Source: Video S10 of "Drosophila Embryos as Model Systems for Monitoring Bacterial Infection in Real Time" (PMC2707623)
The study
The authors inject bacteria, or a purified bacterial toxin, into living Drosophila embryos and film the embryonic hemocytes (macrophage-like blood cells) by time-lapse confocal microscopy. Mcf1 (Makes Caterpillars Floppy 1) is a protein toxin of the insect pathogen Photorhabdus.

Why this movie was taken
It is part of a set testing whether the small GTPase Rac, known from earlier work to act in cell migration and phagocytosis, matters for how hemocytes respond to Mcf1. The hemocytes here express constitutively active Rac (RacV12) and the embryo was injected with purified Mcf1. Embryos were collected for injection at stage 15. Green is GFP driven in hemocytes (srpGAL4 and crqGAL4 drivers, according to the methods); it marks the cells and is not stated to be an actin marker in this cross. Single panel, 63× objective. Each time point is made from four optical slices, 120 s apart, for about 60 min. No clock or scale bar is visible in the frames; the delay between injection and the first frame is not given.

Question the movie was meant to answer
What do the shape, protrusions and position of RacV12-expressing hemocytes do over time after Mcf1 injection?

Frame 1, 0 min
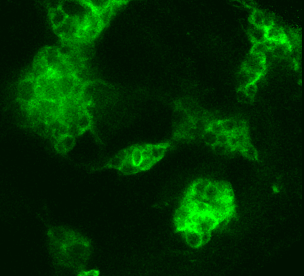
Embryonic hemocytes are macrophage-like cells that crawl through the embryo on actin-driven lamellipodia and filopodia, engulfing apoptotic cells and microbes. Rac normally cycles between GTP-bound and GDP-bound states, so actin-driven protrusion can be switched on and off locally. RacV12 is locked in the GTP-bound form, which should keep driving actin assembly without the usual spatial control. The experiment asks how cells in that state respond to Mcf1, a toxin from an insect pathogen.

The hemocytes are already in contact with injected toxin for an unknown time, so this is not an untreated baseline. They sit in compact groups or as large, rounded bodies whose cell borders are hard to resolve, and GFP outlines many round, unlabelled compartments inside them. Most are probably phagosomes holding apoptotic debris, some may be nuclei; toxin-induced vacuoles cannot be excluded. One spindle-shaped hemocyte between the groups is drawn out at both ends, and fine processes leave the large cluster beside it. A dimmer hemocyte has a faint, sheet-like area extending from its vacuolated body, perhaps a thin lamella or part of a cell lying out of focus. The cells thus still hold protrusions, but whether these move or are fixed in place needs later frames.

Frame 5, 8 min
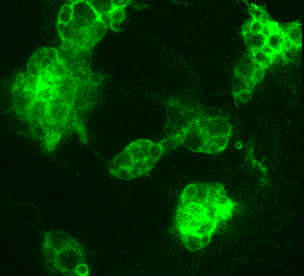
The hemocytes are still remodelling, so their protrusions are not fixed in place at this stage. The spindle-shaped cell withdraws its outer tail, mostly between 4 and 8 min, and rounds into a smooth oval, yet its other end stays joined to the neighbouring cell by a process. Whether this is contact or a shared membrane is not resolved.

That neighbour pulls in on its far side. A thin tether is stretched out by 4 min, a small GFP-rimmed vesicle sits at its base by 6 min, and by 8 min both appear detached from the body, a sign of retraction with incomplete release of adhesion. Persistent Rac-GTP could favour this by sustaining adhesion and protrusion, but toxin damage would also fit.

Its many small compartments give way to a few large ones, perhaps through phagosome fusion or swelling, though a focus shift could contribute. The big cluster reshapes its edge processes, while the compact group stays put: the cells move their edges with little net migration.

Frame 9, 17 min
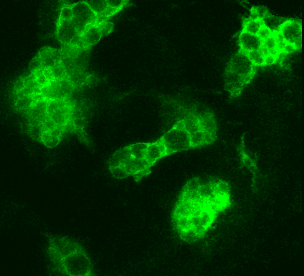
The two joined hemocytes draw together without separating: their narrow bridge broadens from 10 min, and by 14 min a large compartment occupies the neck. The neighbour's far edge has moved toward its partner by about one cell width since 0 min, while the partner stays nearly in place, so this is probably contraction against a retained attachment. The continuous outline could mean fusion, but tight apposition, or a single stretched cell, would look the same.

Protrusion also continues. A fine thread from the big cluster reaches the partner's outer end at 10 min and has pulled back by 12 min. The partner grows a small ruffled outgrowth on its flank from about 12 min, while the compact group pushes out a lobe at 10 min and largely reabsorbs it by 17 min. Rac-driven actin assembly would explain such local activity.

The supposed detached tether keeps changing shape and is a branched strand at 17 min, so it may instead be part of a thin living cell. The distant vacuolated group gains larger compartments and has become much more GFP-positive since 0 min, through swelling, fusion, a thicker body or a focus shift.

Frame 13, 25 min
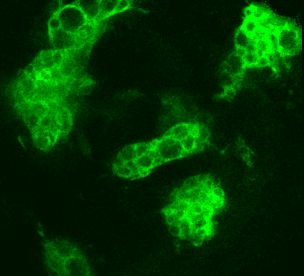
The hemocytes keep making and withdrawing protrusions within minutes, so actin turnover persists despite locked Rac-GTP, although the cell bodies travel little. In the joined pair, the ruffled outgrowth sharpens into two thin spikes at 19 min, then shrinks to a stub and is nearly flush by 25 min. At the pair's opposite end, a fine process extends toward the branched strand at 25 min, either a new filopodium or a retraction fibre coming into focus.

The pair also shortens further and loses its waist, becoming one sausage-shaped body filled with compartments. This supports continued contraction or merging, but still does not prove fusion. The compact group develops a scalloped edge and a pointed projection by 23 min. The lobe below the distant vacuolated group narrows into a ragged, branched tip, probably pulled thin between adhesion and retraction.

The strand shrinks after 19 min, through withdrawal, fragmentation or loss of focus. No hemocyte visibly rounds up and freezes, so any Mcf1 paralysis is not evident yet.

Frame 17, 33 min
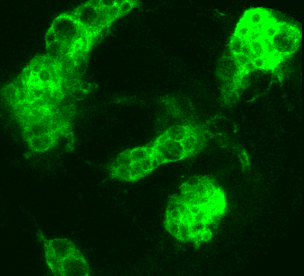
The hemocytes are still pushing out curved membrane folds half an hour in, and one in the compact group is a candidate uptake event. Its pointed projection gives way at 27 min to a strongly GFP-rimmed ring at the cell edge; by 29 min the ring is round and sits deeper in the cell, and by 31 min its rim has dimmed. A ruffle closing into a macropinosome or phagosome would fit, and Rac is needed for both kinds of uptake in other cells (PMC13079925), but a compartment crossing the focal plane could look similar.

The distant group consolidates its ragged lobe into a finger by 29 min, with a faint sheet between it and a second arm. A bright arc spans that gap at 31 min and joins the second arm by a fine strand at 33 min; a similar arc loops from the joined pair's end from 31 min. These are probably ruffles or lamella rims, with no closure seen.

The pair stops shortening and regains its waist, with a bright boundary across it at 27 min, so two apposed cells now seem likelier than fusion. Its outer end tapers and sprouts fine spikes. The big cluster extends a long process by 31 min and largely withdraws it by 33 min. Cell bodies barely migrate.

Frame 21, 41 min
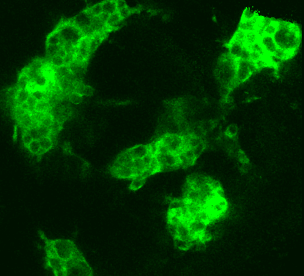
The hemocytes still ruffle strongly, and one protrusion can be followed as it rises, opens and folds back within about six minutes. The joined pair raises a small spike on its flank at 35 min, swells it into a ruffled bulge at 37 min and opens it into a thin-rimmed loop around an unlabelled space at 39 min. By 41 min this has shrunk to a short, stalked lobe. A folding ruffle, probably driven by Rac-GTP, fits this best; a macropinocytic cup or bleb is possible, but no internalised vesicle is seen here.

The pair's waist fills out again while a bright internal boundary persists, favouring two apposed cells, and by 41 min the pair has shortened once more. Its far end joins the branched strand at 37 min, supporting a living extension rather than debris; a ring-like swelling lies there by 41 min.

The distant group loses its arc, leaving a short isolated piece, so uptake there gains no support; its body turns angular, probably under tension. The compact group swells and reabsorbs a lobe. Cell bodies still barely migrate.

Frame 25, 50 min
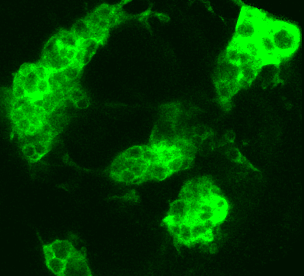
The hemocytes still cycle protrusions within minutes, but several extensions are now being drawn in while most bodies stay put. The joined pair's stalked lobe collapses to a bright knob by 43 min and is almost reabsorbed by 46 min, completing the retraction. A faint patch that appears beside it from 48 min could be a thin lamella, another cell's process or a shed fragment.

The pair shortens by about a tenth between 41 and 43 min as the end nearer the branched strand pulls in; its outer end holds its place, and its waist is lost again, so the waist is a poor guide to fusion. From 43 min a fine process lies between that outer end and the big cluster, and by 50 min it nearly bridges them. It could belong to either.

The compact group shoots out a hooked spike by 43 min, which becomes a small ring-shaped swelling at 46 min and a blunt point by 50 min. The ring could be a folding ruffle or a compartment pushed into the protrusion; unlike the ring at 27-29 min, it is not seen to move inward. The big cluster's other end process branches and reaches outward, while the distant group withdraws its lower tip and spreads a ragged fringe nearby. This turnover fits active Rac sustaining protrusion, with no general Mcf1 freezing, though neither cause can be isolated here.

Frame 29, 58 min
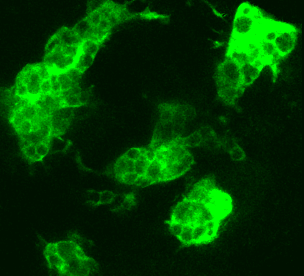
The hemocytes are still extending and withdrawing processes at the end of the hour, and thin extensions now link neighbours whose bodies have barely moved. The process between the joined pair's outer end and the big cluster thickens by 52-54 min and persists to 58 min, although it looks broken at times. On the pair's other side, a chain of GFP-rimmed rings spans toward the strand from 54 min, while the strand draws in its tail to a rounded tip around one large compartment. The chain is probably a thin, vacuole-filled extension.

The pair also sends a process from its flank at 52 min. By 56 min it appears continuous with the faint patch, now a branched structure reaching away from the pair, and by 58 min the link is gone, leaving small ring-like outlines. The patch is therefore less likely to be a shed fragment; it is probably a thin extension of the pair or of another cell touching it.

The big cluster's branched end process narrows into a straight spike, and the distant group grows a forked projection while its lower tip blunts. In the compact group, one strongly GFP-positive cell becomes smooth and rounded, perhaps through local contraction, but its neighbours keep fine spikes.

Sustained Rac-GTP could explain protrusion without net travel, since migration needs one dominant front.

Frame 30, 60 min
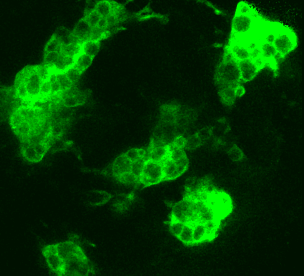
The hemocytes end the hour still reshaping their edges, with most bodies almost where they began. The exception is the joined pair, which is about 40% shorter and correspondingly wider than at 10 min: its second cell's far edge has come about two cell widths toward a partner that held its place. The visible area is nearly unchanged, so this is compaction rather than loss of material.

The distant group's lower lobe now carries a small GFP-rimmed ring on its flank, absent at 58 min, and a similar ring stands out where the pair meets its strand. Each could be a folded ruffle, a small bleb, a macropinocytic cup or a vacuole coming into focus; one time point cannot show closure or uptake. The distant group's forked projection shortens, the big cluster's straight spike branches again, and the ring-like outlines beside the pair open into a single arc, so protrusion and withdrawal continue together.

Compartments sharpen in the pair while others blur in the big cluster's lower part, so the focal plane or cell depth probably shifted; this weakens my earlier suggestions of compartment fusion or swelling. RacV12 hemocytes therefore show no general freezing during this hour of Mcf1 exposure, but attributing that to Rac requires the control movies.

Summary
Embryonic hemocytes move and engulf material by assembling actin at the cell edge, and Rac in its GTP-bound form promotes that assembly. RacV12 cannot switch off, so these cells should protrude persistently with poor spatial control. Already exposed to Mcf1 at 0 min, they sit in clusters, packed with unlabelled compartments that are probably mostly phagosomes. By 8 min the spindle-shaped hemocyte has withdrawn its tail and rounded. By 17 min its neighbour has shortened toward it, and the pair compacts further by 25 min and again from 41 min, ending about 40% shorter than at 10 min. At 27-29 min a bright-rimmed ring forms at the compact group's edge and moves inward, and around 31-33 min thin arcs, probably ruffle rims, span gaps beside the distant group and the pair. At 35-41 min one flank protrusion swells, opens into a loop and shrinks to a stalked lobe, which is nearly reabsorbed by 46 min. From 50 to 60 min fine processes link or nearly link the pair to the big cluster and to the strand. Edges turn over within minutes while most bodies stay near their starting places.

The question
The movie answers the descriptive question fairly well. RacV12 hemocytes stay clustered and vacuolated after Mcf1, repeatedly extending and withdrawing spikes, ruffles and branched processes, with no general freezing through 60 min (the 35-46 min cycle is clearest). Most groups barely migrate; the exception is the pair's second cell, whose far edge comes about two cell widths toward its partner, a little over half of that by 17 min. In the study's companion movies, hemocytes without RacV12 given the higher Mcf1 dose keep nearly the same outline for an hour, while those given heat-inactivated BSA crawl and rearrange. RacV12 cells fall between: active edges, little travel. Two comparisons limit the reading. Hemocytes given half the dose also ruffle without migrating, so less effective toxin exposure could look similar, and RacN17 cells, with Rac inhibited, keep changing shape too, so the lack of freezing does not simply follow the level of Rac activity. Reporters and embryos differ, injection delay is unknown, and without uninjected RacV12 cells the clustering and poor travel cannot be assigned to Rac or toxin.

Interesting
First, the distant group becomes steadily more GFP-positive, at least doubling, with much of the rise by 17 min; other groups rise modestly. One cell in the compact group instead brightens near 12 min, dims by 25 min and is brightest at the end. Both finally saturate. Continued reporter expression could explain the steady rise, but contraction into a thicker body or a focus change better fits the fluctuating cell. A second, constitutive fluorophore with full-depth stacks, plus a viability dye, would separate these.

Second, the joined pair compacts while keeping its attachment, with an internal boundary visible at times and little change in area. Persistent adhesion pulled by contraction is moderately likely; fusion is unproven. Membrane and nuclear markers, photobleaching of cytoplasmic GFP across the boundary, and laser cutting would test it.

Third, loops and GFP-rimmed rings form at cell edges (27, 39, 46 and 60 min). Only the 27 min ring is seen to move inward and then lose its bright rim, so it is the best candidate for macropinocytosis or phagocytosis; the others may be folded ruffles or blebs. Rac is a regulator of both kinds of uptake in other cells (PMC13079925). Fluorescent dextran with an F-actin marker, imaged faster in full stacks with and without toxin, would show whether they close.

